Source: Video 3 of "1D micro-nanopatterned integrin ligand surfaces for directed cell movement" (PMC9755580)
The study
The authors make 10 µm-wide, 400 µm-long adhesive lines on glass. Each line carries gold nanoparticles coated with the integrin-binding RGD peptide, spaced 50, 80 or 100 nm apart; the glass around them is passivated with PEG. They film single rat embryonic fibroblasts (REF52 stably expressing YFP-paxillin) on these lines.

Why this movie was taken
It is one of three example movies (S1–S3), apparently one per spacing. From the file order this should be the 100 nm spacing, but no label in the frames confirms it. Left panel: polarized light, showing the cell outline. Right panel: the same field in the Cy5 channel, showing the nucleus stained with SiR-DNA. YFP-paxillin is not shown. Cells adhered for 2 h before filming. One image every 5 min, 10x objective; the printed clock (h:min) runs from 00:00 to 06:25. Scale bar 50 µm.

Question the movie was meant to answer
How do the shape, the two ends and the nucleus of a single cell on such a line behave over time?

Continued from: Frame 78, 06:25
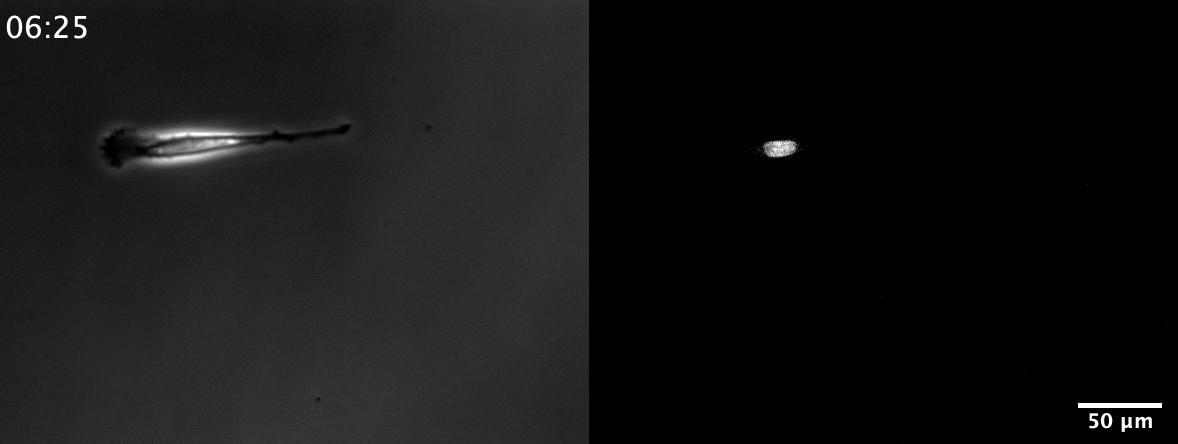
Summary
A fibroblast on a narrow RGD line moves by pushing out one end, drawing its body after it and periodically freeing the other. Actin polymerisation, integrin adhesions and myosin contraction probably drive these steps, though none was imaged. The cell starts about 75 µm long, with a central nucleus and no clear front. By 00:50 one end leads and the nucleus sits nearer to it; this polarity never reverses. The front advances while the rear holds on through a thinning tail, and the cell reaches about 190 µm by 03:15. The rear then slips and recoils about 50 µm by 03:25, re-anchors, and recoils about 70–80 µm more by 04:05, returning the cell to near its starting length. The body catches up, and a third stretch brings the cell to about 150 µm at 06:25, with one partial slip and regrowth on the way. Corrected for early stage drift, the front has moved about 200 µm, the nucleus 185 µm and the rear 125 µm.

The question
The movie answers the question clearly for this one cell's shape, ends and nucleus, but only partly for mechanism. Shape alternates between long and tailed (02:25, 05:00, 06:25) and short (00:00, 04:05). The front advances in small, uneven steps with ragged lobes; the rear holds for long periods, then jumps (03:15–03:25, 04:00–04:05). The nucleus moves more smoothly than the rear, stays lengthwise and usually lies ahead of the midpoint, falling behind it only briefly at 04:05. Five-minute sampling gives only minimum recoil speeds. Adhesions and forces are unseen and the 100 nm spacing is inferred. The companion cells (S1, S2) also collapse abruptly and re-spread, S2's while rounded with compact, bright DNA, probably in mitosis, so single examples cannot show what spacing does.

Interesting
The rear also grows outward: its tip gains 3–4 µm by 03:40, about 5 µm by 04:40, and regrows about 8 µm by 06:10. It may keep some protrusive activity that renews its grip. I am fairly confident of the growth, less of its cause; imaging actin and YFP-paxillin faster, with local Arp2/3 or formin inhibition, would test it.

The nucleus barely responds to the first recoil. In the second, after the body's shoulders smooth out, it moves about 9 µm and then widens from about 9 to 11 µm. Side attachments may have kept the body tense the first time. This is tentative: the nucleus was already accelerating and moved as far in the next five minutes. Laser-cutting the tail with and without paxillin-marked shoulders would test it.

The front does not surge at either release, but ten minutes after the second its rate doubles from about 0.4 to 0.7 µm/min for some 25 min. No such rise follows the first. Full slackening may free protrusion, but one event cannot show this; tail cutting with traction measured on soft patterned gels would test it.

After the first release a small dot marks the old grip site for over an hour, and S1's cell leaves a trail of similar residues. These are probably torn membrane or adhesions, as in other fibroblasts (PMC10431708); staining for integrin and membrane would tell.

